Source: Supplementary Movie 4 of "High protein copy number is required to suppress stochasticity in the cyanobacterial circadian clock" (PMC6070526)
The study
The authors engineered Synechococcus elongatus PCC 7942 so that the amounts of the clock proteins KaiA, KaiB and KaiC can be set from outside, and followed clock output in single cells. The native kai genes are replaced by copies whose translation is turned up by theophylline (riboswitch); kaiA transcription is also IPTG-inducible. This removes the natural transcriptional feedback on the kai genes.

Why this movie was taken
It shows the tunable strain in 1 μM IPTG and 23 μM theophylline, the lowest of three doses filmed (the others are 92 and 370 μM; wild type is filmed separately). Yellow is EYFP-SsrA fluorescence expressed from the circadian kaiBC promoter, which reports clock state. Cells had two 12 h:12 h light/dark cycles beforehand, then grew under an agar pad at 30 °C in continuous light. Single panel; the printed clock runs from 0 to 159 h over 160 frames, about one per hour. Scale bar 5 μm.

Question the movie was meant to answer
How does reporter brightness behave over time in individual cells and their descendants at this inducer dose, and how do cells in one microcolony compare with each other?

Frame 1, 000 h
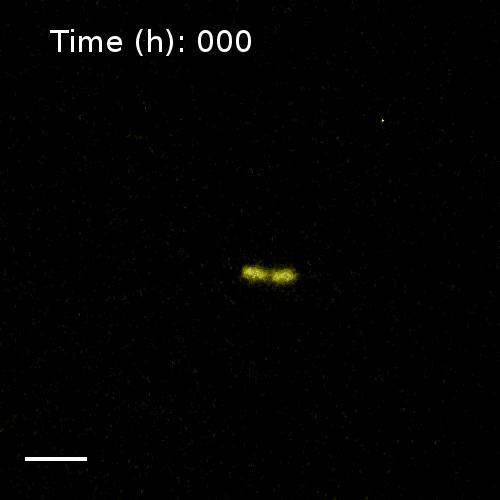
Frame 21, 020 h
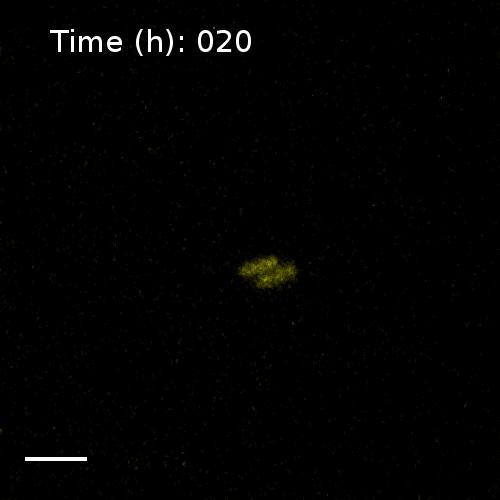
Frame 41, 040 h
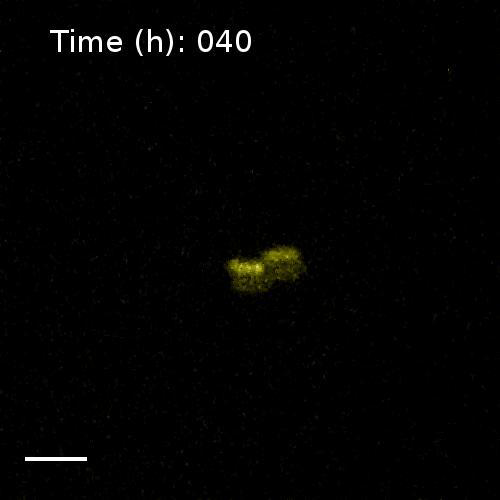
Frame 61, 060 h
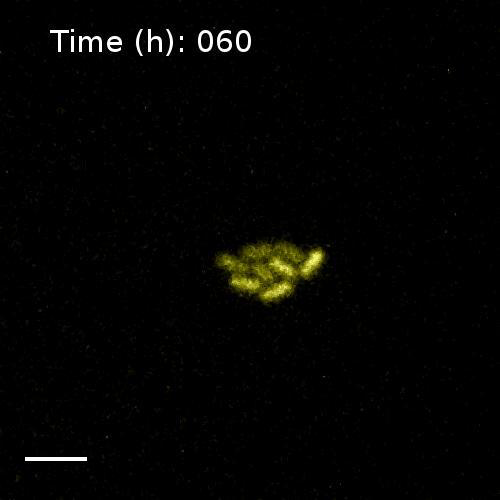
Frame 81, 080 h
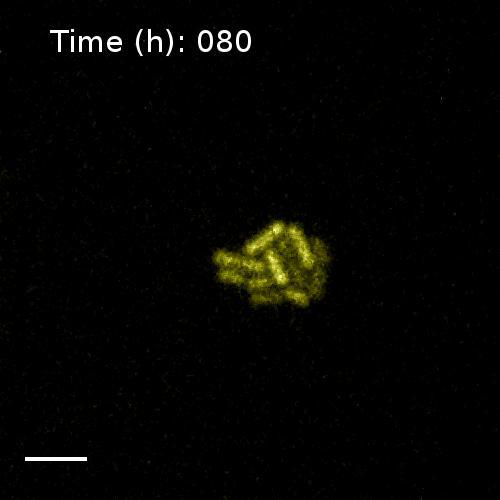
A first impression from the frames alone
The families appear to separate by staying off for different times, not by pulsing differently. Seen: both sisters dim together and are equally dark at about 27-31 h. The upper pair switches on by 36-40 h, while the lower pair stays dark until about 50 h. Each family then gives a strong pulse of roughly 10-15 h. Several later pulses also last about 10-15 h within intervals near 30 h, such as the short lower-centre cell at 132-142 h and the central stack at 139-149 h. Inference: the extra and variable time may sit mainly in the promoter-off state. KaiC would then wait for a rate-limiting, noisy step before re-phosphorylating. KaiA is a candidate because it drives phosphorylation and its transcription is also set by low IPTG. That would make the clock behave like a relaxation oscillator with a stochastic pause, rather than an oscillator that is uniformly slow or noisy at all phases. The background predicts none of this phase dependence.

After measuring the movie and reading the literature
Low-dose clock cells vary most in dim time
In two bacterial colonies with scarce clock proteins, cells differed more in how long they stayed dim than in how long they stayed bright, although at the lowest dose the bright time also became longer and more variable.

What cannot be tested comes first. The movies report only the kaiBC promoter, IPTG is constant, and each dose is one colony. So whether KaiC waits for KaiA, or the clock is a relaxation oscillator, stays untested. The strict claim of a fixed pulse with a random pause came out wrong: from 370 to 23 µM the bright time lengthens by 43%, the dim time by 27%, and the spread of bright times triples.

The description itself holds. All four tracked granddaughters dim at 15-17 h. The upper two are half-on at 39-41 h and the lower two at 49-52 h, then all stay bright for 14-17 h. The families differ by about ten hours in waiting and about three in pulse length. That is a single event, and its trough may include adjustment after entrainment.

I therefore measured every cycle in four movies. Wild type and full dose have equal relative spread in bright and dim times (ratios 0.96 and 1.03). The two low-dose colonies do not: 1.45 at 92 µM and 1.60 at 23 µM. At 23 µM, 12 of 39 dim times but 4 of 43 bright times lie more than 20% from the median; at 92 µM, 7 of 40 against 4 of 50. The tracks reproduce the paper's period means and timing errors.

Related cells and small samples could mimic this, so I simulated branching colonies and analysed them identically. Evenly spread noise reaches the observed ratios in 1% (23 µM) and 3% (92 µM) of runs. Whole-cycle speed differences reach them in 1.3% and 18%, so at 92 µM that rival stands. Some bootstrap intervals include no effect. Dim time also carries most period variance in the full-dose control (0.94), and the rise/fall split shows no asymmetry at 23 µM. The best reading is noise in both halves, weighted to the dim half.

The source paper reports desynchrony, peak-to-peak error and a longer period, and models KaiA complexes as the bottleneck. Supplementary Fig. 3 adds amplitudes, light-dark traces and correlations. None splits the cycle, and the authors told a reviewer they lacked a simple mechanism for the longer period. My rough version of their model gave no growing asymmetry as copy number falls, but it is a weak test. Loss of KaiA leaves the promoter near trough level, compatible with the KaiA idea only. Searches found no such split. More colonies and an IPTG series would decide it.

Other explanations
1. Phase-uniform noise plus few, related intervals. For: one colony per dose; several bootstrap intervals include 1. Against: matched null p=0.010 and 0.030. About 0.1.
2. Whole-cycle speed variation between cells or lineages. For: cannot be excluded at 92 µM (CV ratio p=0.18, SD ratio p=0.08); sisters switch on within 2 h. Against: p=0.013 at 23 µM; on and off times should then rise together, but their correlation is -0.11 and -0.25 (opposite measurement error at the shared boundary also pushes this negative). About 0.15.
3. Measurement artefact (reporter decay, neighbour light, missed pulses). For: at a permissive prominence a few off-times above 36 h appear. Against: no excess in controls with the same pipeline; activity correction with an assumed 6 h loss keeps 1.28-1.48; stricter prominence leaves longest off-times of 22-29 h. About 0.1.
4. Adjustment after entrainment or inducer change explains the long first trough (about 25 and 34 h). For: longer than most later troughs. Against as a full account: with starts after 45 h ratios are 1.69 [1.19-2.59] at 92 µM and 1.46 [0.90-2.54] at 23 µM. Probably contributes to the window reported.
5. The authors' KaiA-sequestration noise already yields the asymmetry. An approximate reimplementation gave low/high CV ratios for KaiC phosphorylation of 1.66, 1.20, 0.80 at 1, 0.5, 0.25 copy: no growth as copy falls. Weak test: full-copy period was 21.5 h rather than 24, and the map to promoter state is unknown.

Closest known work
Nearest: PMC6070526 (opened; source). Same: same strain and movies, noisier and slower cycles at low Kai dose, KaiA feedback as modelled bottleneck. Left as new: splitting each cycle into promoter-on and promoter-off time and finding more variability in the off half in the two low-dose movies.
PMC7205874 (opened by keyword). Same: kaiBC promoter output when KaiA is missing sits near the wild-type trough level, compatible with low active KaiA holding cells off. Differs: bulk bioluminescence, kaiA null, no single-cell intervals.
PMC7907350 (not opened, abstract): modelled switching of KaiC hexamers synchronised by KaiA sequestration.
PMC8064755 (not opened, abstract): single-cell clock noise in Anabaena.
PMC2657111 (not opened, abstract): relaxation-oscillator theory.
Six searches of open titles and abstracts showed no on/off variance result for this clock.

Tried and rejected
Rejected as causes: repeated frames and saturation, tracking failure (overlays; periods match the paper), smoothing choice. Did not support the reading: trough-to-peak versus peak-to-trough times show no asymmetry at 23 µM (17.0±4.5 vs 17.8±4.0 h) and at 92 µM a larger spread in rise (14.8±4.4 vs 15.7±2.8), though extrema of flat troughs are poorly located; off share of period variance is as high in the 370 µM control (0.94) as at low dose; SD ratio exceeds 1 at 370 µM (1.48), so SD alone is not diagnostic. Not pursued: a small bump near 36 h in some lower-family traces, possibly neighbour light. Frames after 129 not tracked.

